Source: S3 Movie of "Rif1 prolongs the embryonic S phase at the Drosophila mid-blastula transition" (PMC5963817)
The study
The authors use live imaging and genetics in Drosophila melanogaster embryos to ask how the timing of DNA replication, and so the length of S phase, is controlled around the mid-blastula transition. They focus on Rif1, a conserved protein and candidate repressor of replication.

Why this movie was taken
To follow Rif1 and active DNA replication together in the same living nuclei. No treatment is described for this embryo. Green is Rif1-GFP, tagged at its endogenous gene; magenta/purple is mCherry-PCNA, a transgene under its own promoter. PCNA travels with the replicating DNA polymerase, so its recruitment to a region marks replication there. Single merged panel, spinning disk confocal, 100× oil objective, z-stacks (shown as projections) every 2 min; printed clock 0 to 1 h 30 min; printed scale bar 4.10 µm. Filming starts at the end of mitosis 13 and covers cycle 14. Tissue moves at gastrulation, around 1 h, and focus was adjusted by hand at 1:08.

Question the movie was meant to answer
Where in the nucleus are Rif1 and PCNA over time, and how do the two signals relate in space and timing?

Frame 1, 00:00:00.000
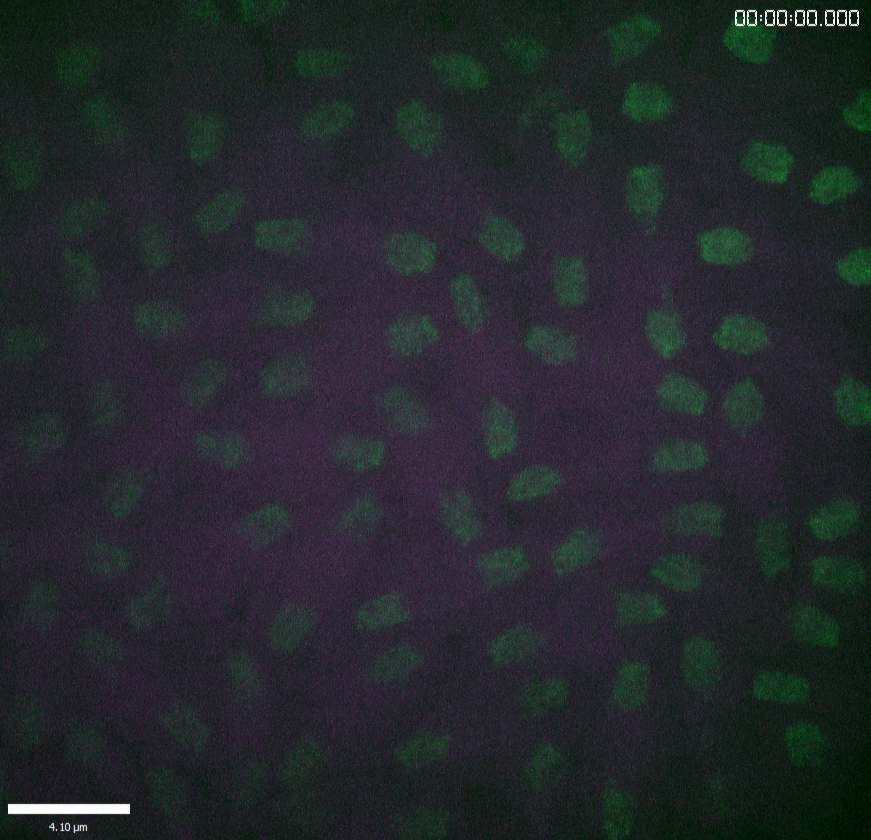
This is the surface of a syncytial Drosophila embryo, where nuclei divide almost synchronously in a shared cytoplasm. In the earlier, rapid cycles, nearly the whole genome replicates together and S phase lasts only minutes. At the mid-blastula transition, cycle 14 S phase stretches to over an hour, because satellite repeats, packed into heterochromatin, replicate late and in sequence. Rif1 is a candidate brake: in other work it recruits protein phosphatase 1, which counters the kinases that fire origins (PMC9245680). If it acts locally here, Rif1 should sit on late-replicating sequences and leave before PCNA arrives; the movie tests that order.

Now the nuclei are finishing mitosis 13 and are not replicating. Rif1-GFP fills compact, barrel-shaped territories almost evenly, with no bright foci, so it is not yet visibly concentrated on particular sequences. About two-thirds of the barrels have a neighbour lined up end to end along the same axis, twice the chance rate, so they are probably daughter chromosome sets in late anaphase or telophase, already separated. Chromosomes are unlabelled here, but in a histone-labelled embryo of the same study Rif1 covers daughter masses like these. PCNA forms a cytoplasmic haze and is not enriched in the barrels, as expected when no replication forks are active and interphase nuclear import has not resumed.

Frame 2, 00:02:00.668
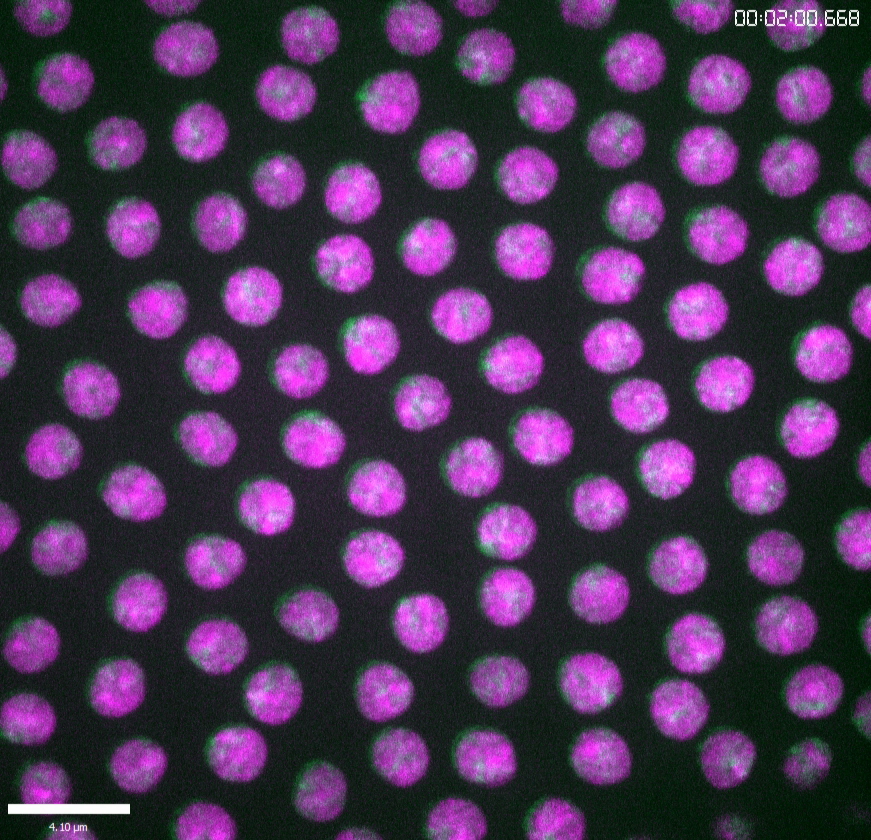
The nuclei have left mitosis 13 and entered cycle 14, and replication is probably starting. PCNA has moved from the cytoplasmic haze into every nucleus within two minutes, leaving the cytoplasm dark, as expected when nuclear import resumes. It fills the round nuclei but is clearly patchy, consistent with early forks spread over much of the genome, although freshly imported unbound PCNA would add to that fill.

Rif1 is also nuclear and now uneven, with soft patches rather than discrete foci, probably the first sign of Rif1 gathering on particular chromatin. These patches tend to complement PCNA rather than coincide with it: once the small offset between the two channels is allowed for, PCNA is weaker where Rif1 is stronger in about nine of ten nuclei. That is what a local brake on early firing would give, but compact chromatin could also simply hold less free PCNA. The thin Rif1 rim lies on the same side of nearly every nucleus, so it comes from that offset and is not a peripheral domain.

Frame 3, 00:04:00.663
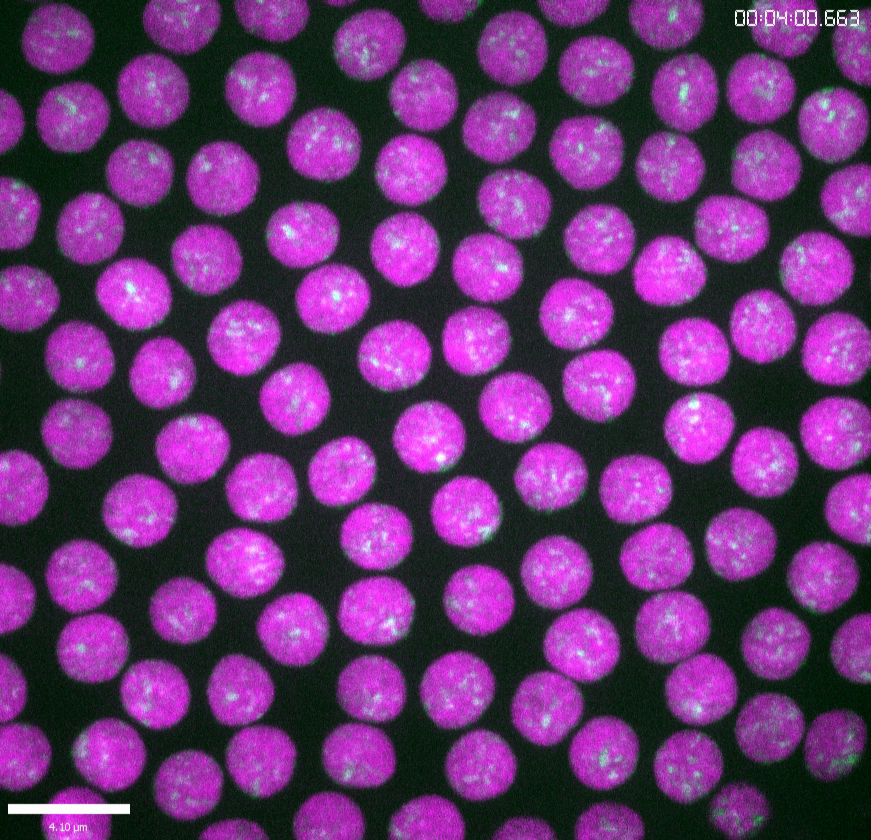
Rif1 is now gathering on particular stretches of chromatin, early in cycle 14 S phase. The soft patches of two minutes ago have sharpened into several foci per nucleus, varying in size and number, some in short strings. They are probably satellite repeats in heterochromatin, although no sequence is marked here. Rif1 recruitment is therefore fast, within minutes of mitotic exit.

PCNA now fills the nuclei much more evenly than at 2 minutes, fitting widespread early replication plus a growing free pool, and this hides most of the earlier complementarity with Rif1. The Rif1 foci look pale because PCNA signal lies over them, but in a projection this could come from chromatin above or below, so it does not show that they are replicating.

The nuclei have grown by roughly a quarter in diameter and rounded up, as expected from continued import and chromatin decondensation. The one-sided Rif1 rim has largely gone, supporting the earlier reading that it was an offset, probably from nuclei moving between channels.

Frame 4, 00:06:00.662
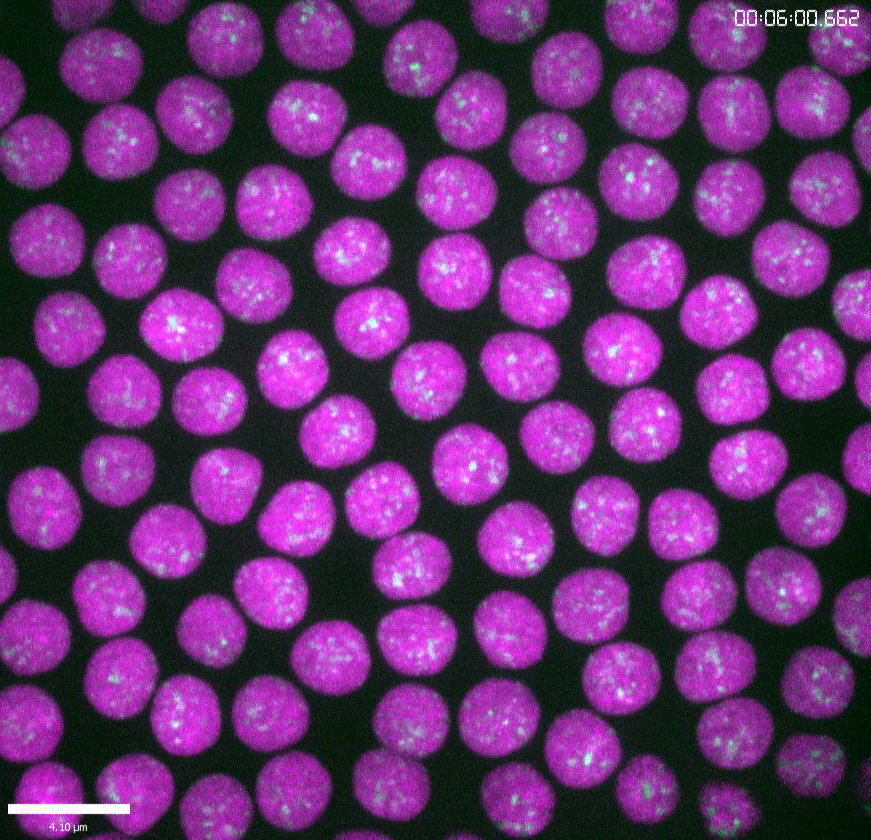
Rif1 continues to concentrate on selected chromatin. Most nuclei now hold several crisp, compact foci against a dimmer nucleoplasm, where two minutes ago many held only soft patches and short strings. More Rif1 binding and the compaction of repeats into chromocenter-like clusters would both sharpen the foci, and these frames cannot separate them.

PCNA still fills every nucleus almost as evenly as two minutes ago, only slightly weaker, so replication is probably still widespread. A few nuclei show small PCNA-rich spots with little Rif1, some right beside a Rif1 focus. These could be early clusters of forks on sequences lacking Rif1, a faint echo of the complementary pattern at 2 minutes. They are few and faint, and many Rif1 foci still look pale from overlapping PCNA, so exclusion is not shown at this stage.

Nuclear growth has slowed to a few percent, and some outlines are now oval or slightly angular. The whole array has shifted together, probably carried by flow in the shared cortex.

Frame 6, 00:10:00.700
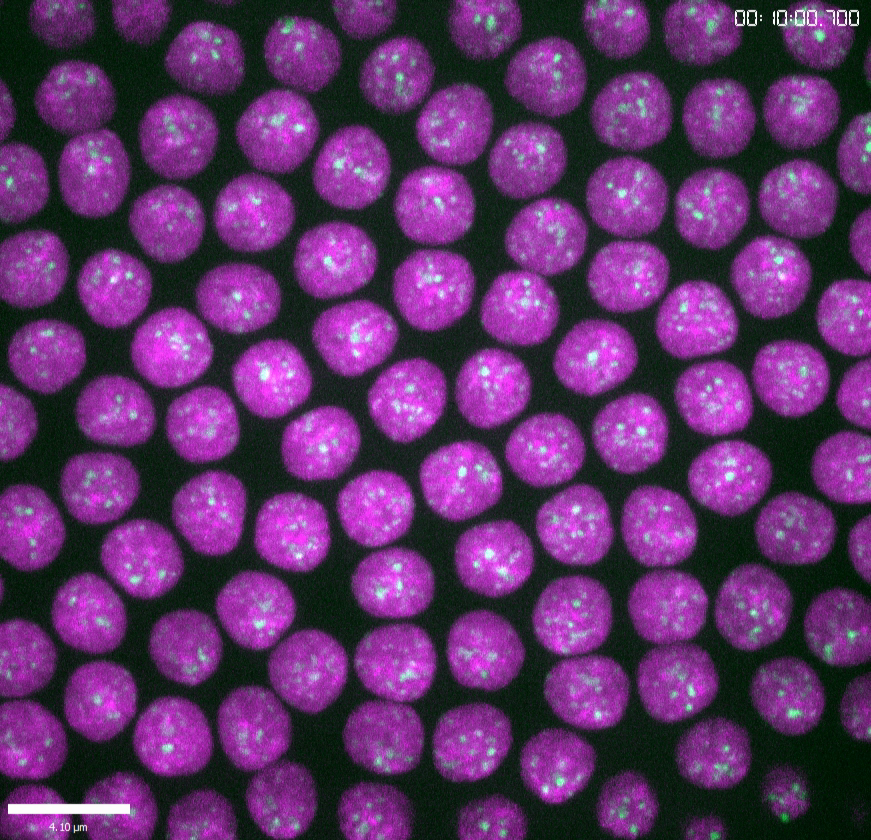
Rif1 domains and replicating chromatin are beginning to resolve from each other. Rif1 foci have become brighter and more compact against the nucleoplasm, and most nuclei now hold several to a dozen of varied size. In the nuclei that can be followed, the brightest foci persist from one time point to the next, so Rif1 marks stable chromatin domains, probably satellite blocks, even if individual molecules exchange.

PCNA's uniform fill has faded steadily, leaving more distinct PCNA-rich patches, many lying between or beside Rif1 foci. This strengthens the earlier hint of separation. Probably some of the widespread early replication is finishing, so forks are fewer and more clustered; bleaching could contribute to the fading but would not itself create patches. Some Rif1 foci now look less mixed with PCNA, though many remain pale and overlap in projection still prevents calling them unreplicated. No clear replacement of Rif1 by PCNA is visible yet, and nuclear size has nearly levelled off.

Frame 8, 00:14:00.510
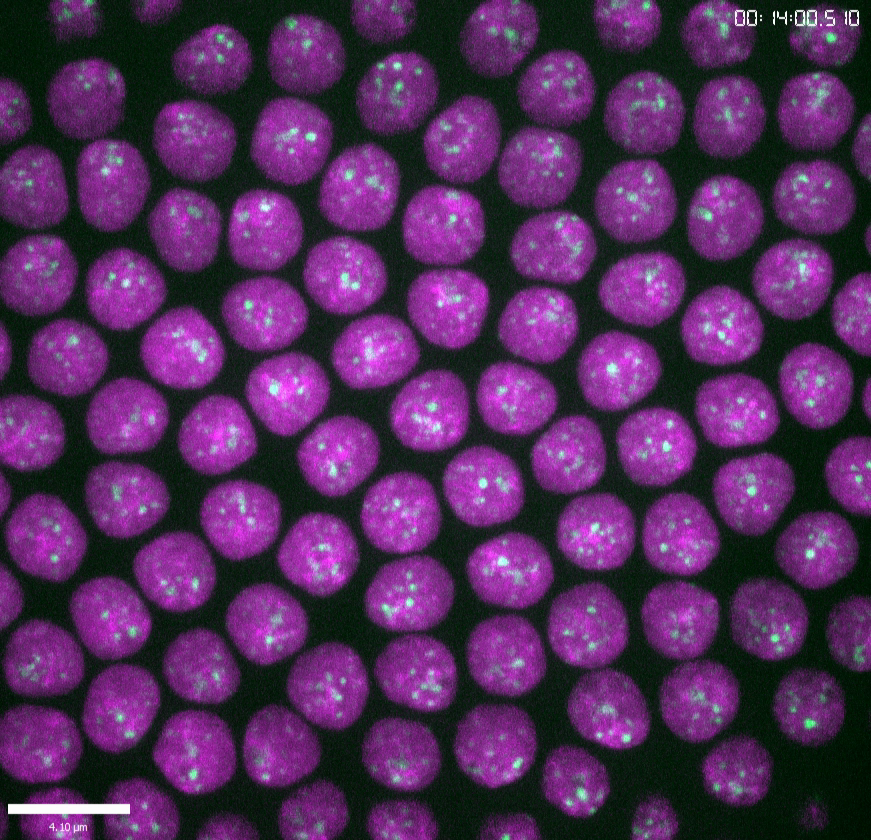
Rif1 holds its place on the large chromatin blocks while it begins to leave some smaller ones, and the early, widespread phase of replication probably winds down. In nuclei that can be followed, the largest round foci persist through all four minutes, but the total falls from about twelve to ten per nucleus, and roughly four in five nuclei have fewer. Some small foci may only have merged or moved out of view as nuclei turned within the projection, but the trend is shared. It is an early sign that Rif1 release is staggered, with small domains first.

PCNA's nuclear fill has dimmed by about a tenth, which fewer active forks or mCherry bleaching could both explain. Its granularity is unchanged: PCNA-rich patches remain between and beside the Rif1 foci, with none obviously gathering on the large Rif1-marked domains. Separation of the two proteins is therefore still partial. Nuclei are only slightly larger, so growth is nearly finished.

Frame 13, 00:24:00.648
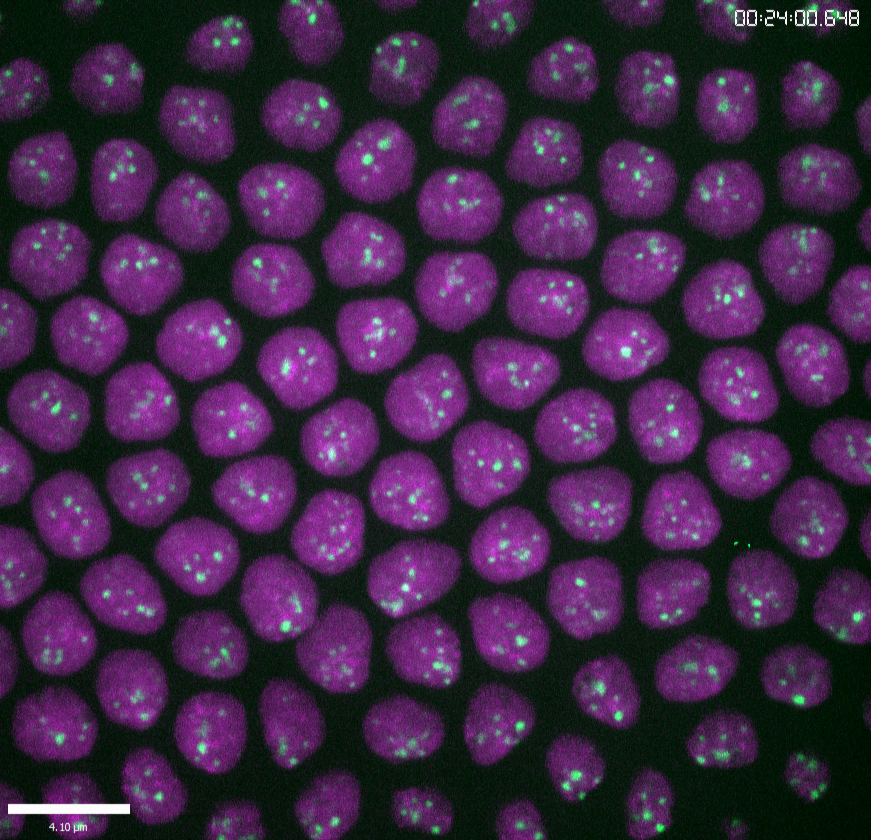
Rif1 is progressively leaving the smaller chromatin domains while the largest ones keep it. Foci fall from about ten to seven per nucleus over these ten minutes, with fewer in nearly every nucleus that can be followed, while the three or so brightest persist undimmed. General bleaching would have dimmed the bright ones too. Staggered release from small late-replicating blocks would produce this, and merging of neighbouring repeats into larger clusters probably adds to it.

PCNA's fill dims by about a fifth, from finished replication, bleaching or both, but its fine pattern does not disappear: small PCNA-rich spots remain between and beside Rif1 foci, so some replication probably continues throughout, as in other work where replication foci appear through most of cycle 14 (PMC9245680). The large Rif1 foci look cleaner mainly because overall PCNA is dimmer; PCNA over them stays within a few percent of its surroundings, with no buildup. Persistence without PCNA accumulation fits a local brake, though only as correlation.

Nuclei have stopped growing and become more angular, perhaps as cytoskeleton reorganizes for cellularization, which is unlabelled here.

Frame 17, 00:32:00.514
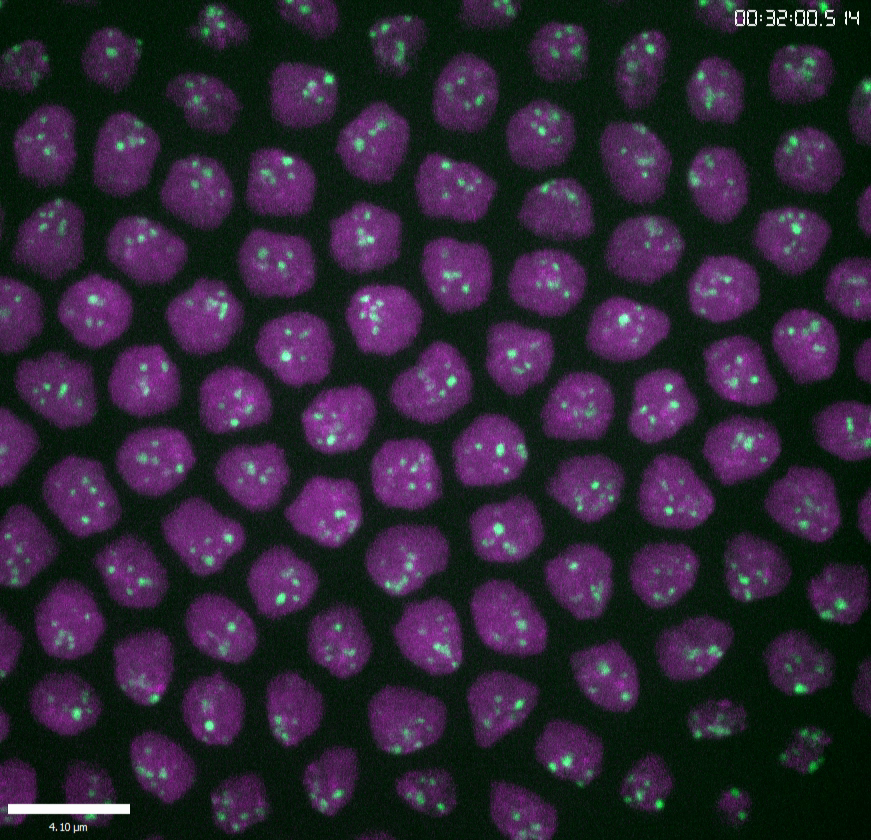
The nuclei keep Rif1 on their largest chromatin blocks while smaller Rif1 domains go on disappearing, about a third of the way through the filmed period. Foci fall from about seven to between five and six per nucleus, and some seven in ten followed nuclei have fewer. The brightest foci persist throughout, singly or in small clusters. Nuclear turning or reshaping could hide individual fainter foci, but the loss has the same direction as before, so Rif1 release is probably still staggered from small to large blocks.

PCNA keeps a dimming, fairly even fill with only scattered small PCNA-rich spots, without clear buildup on the large Rif1 foci. Probably little replication is active in the bulk genome while the large Rif1-marked blocks wait. The replication that should follow loss of each small focus could be missed at two-minute sampling against the free PCNA pool.

The nuclei look roughly a tenth narrower, with wider gaps and more irregular outlines. In cellularizing embryos, nuclei elongate perpendicular to the surface, so this is probably reshaping rather than loss of volume, although depth is not visible here.

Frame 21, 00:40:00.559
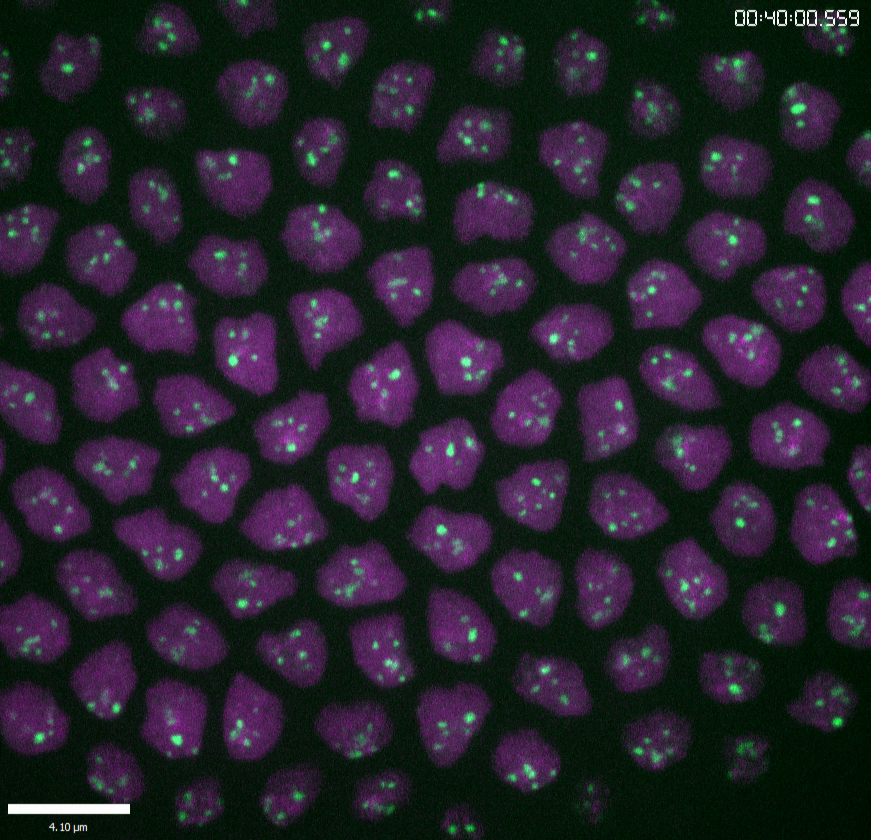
The nuclei still hold their largest Rif1-marked domains while the nuclear envelope is reshaped. In nuclei that can be followed, the brightest foci persist at every time point and keep roughly the same arrangement with their smaller neighbours. The loss of smaller foci has slowed: nuclei go from between five and six to about five foci over these eight minutes. The remaining, mostly large blocks have thus not visibly lost their suspected brake across the population by 40 minutes.

PCNA remains a mostly smooth, dimmer nuclear fill. A few small PCNA-rich spots appear beside or between Rif1 foci, in different nuclei at different times, and seldom last; by 40 minutes they are slightly more prominent. They could be brief, unsynchronized replication of small late sequences, but are too faint to show whether Rif1 left those sites first.

Outlines that were mostly rounded are now often angular, notched or lobed, developing gradually over these eight minutes. In other work on cellularizing embryos, microtubule bundles and the envelope protein Kugelkern drive such lobing, so the same machinery is probably acting here, unlabelled.

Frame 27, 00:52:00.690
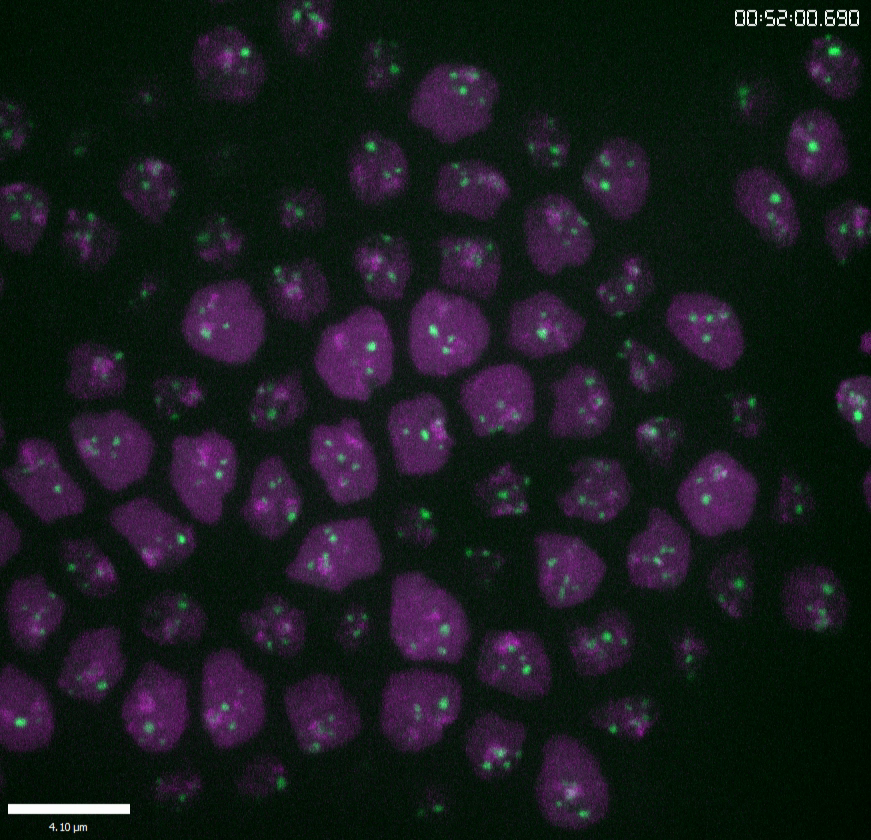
Late replication of the Rif1-marked chromatin appears to be getting under way. PCNA, mostly smooth at 40 minutes, gathers from about 44 minutes into local patches, and by 52 minutes many nuclei hold one or more beside their remaining Rif1 foci. Bleaching cannot create such patches, so forks are probably firing together in late-replicating blocks. In one nucleus that can be followed, small Rif1 foci along one edge turn pale as PCNA gathers there, then give way to a mainly PCNA patch, while a bright Rif1 focus nearby persists. This is the first plausible local handover, fitting a brake released block by block, although two-minute sampling and projection leave the exact order uncertain.

Rif1 foci are fewer in several well-sectioned nuclei, but smaller, dimmer nuclei cannot be counted as losing Rif1. They are probably shifting in depth, so only part of each is imaged. Their foci remain prominent, perhaps because heterochromatin clusters apically at this stage.

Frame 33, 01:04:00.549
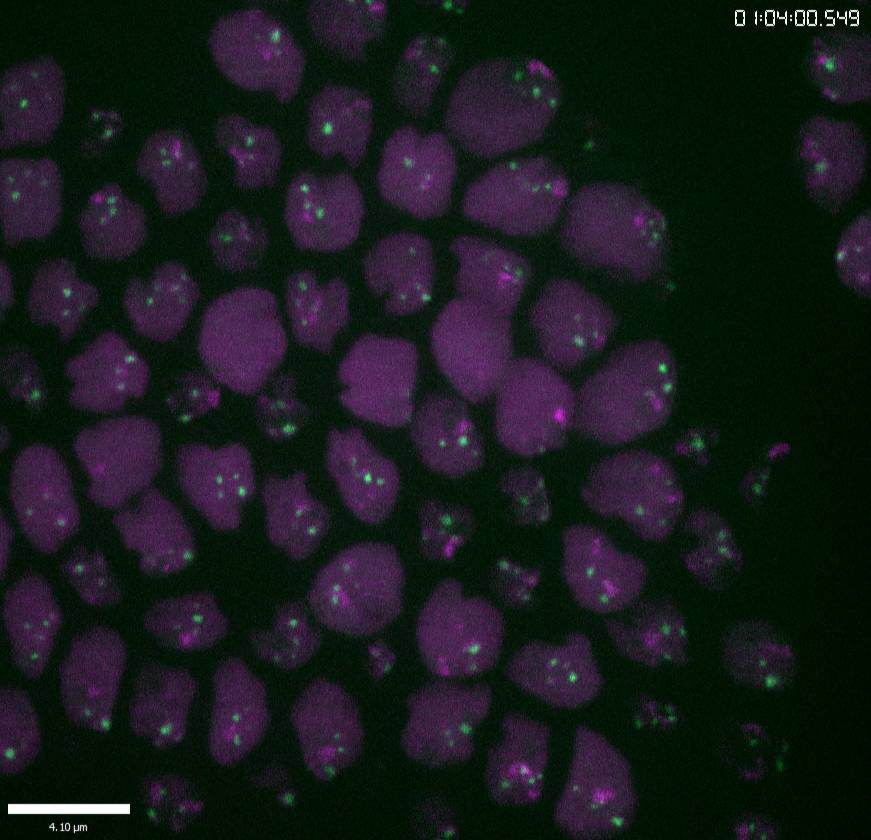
Late replication is now concentrated in discrete blocks that lie mostly beside, not within, the remaining Rif1 domains. PCNA patches that were soft and often whitish with overlapping Rif1 at 52 minutes are now more compact in many nuclei, with little Rif1 in them. One nucleus that can be followed had several Rif1 foci along one edge; PCNA gathers there while Rif1 fades, leaving a bright, nearly Rif1-free PCNA spot by 62 to 64 minutes. This is consistent with Rif1 release permitting replication, but the nucleus may also be shifting in depth.

That caution matters because neighbouring nuclei lost nearly all Rif1 and PCNA foci together between 58 and 60 minutes while keeping a smooth PCNA fill. Such an abrupt joint loss probably means their heterochromatin-rich ends left the imaged depth, not that S phase finished. Small, dim nuclei rich in foci support that polarized arrangement.

Nuclei also crowd together and notch more deeply, probably as gastrulation movements begin.

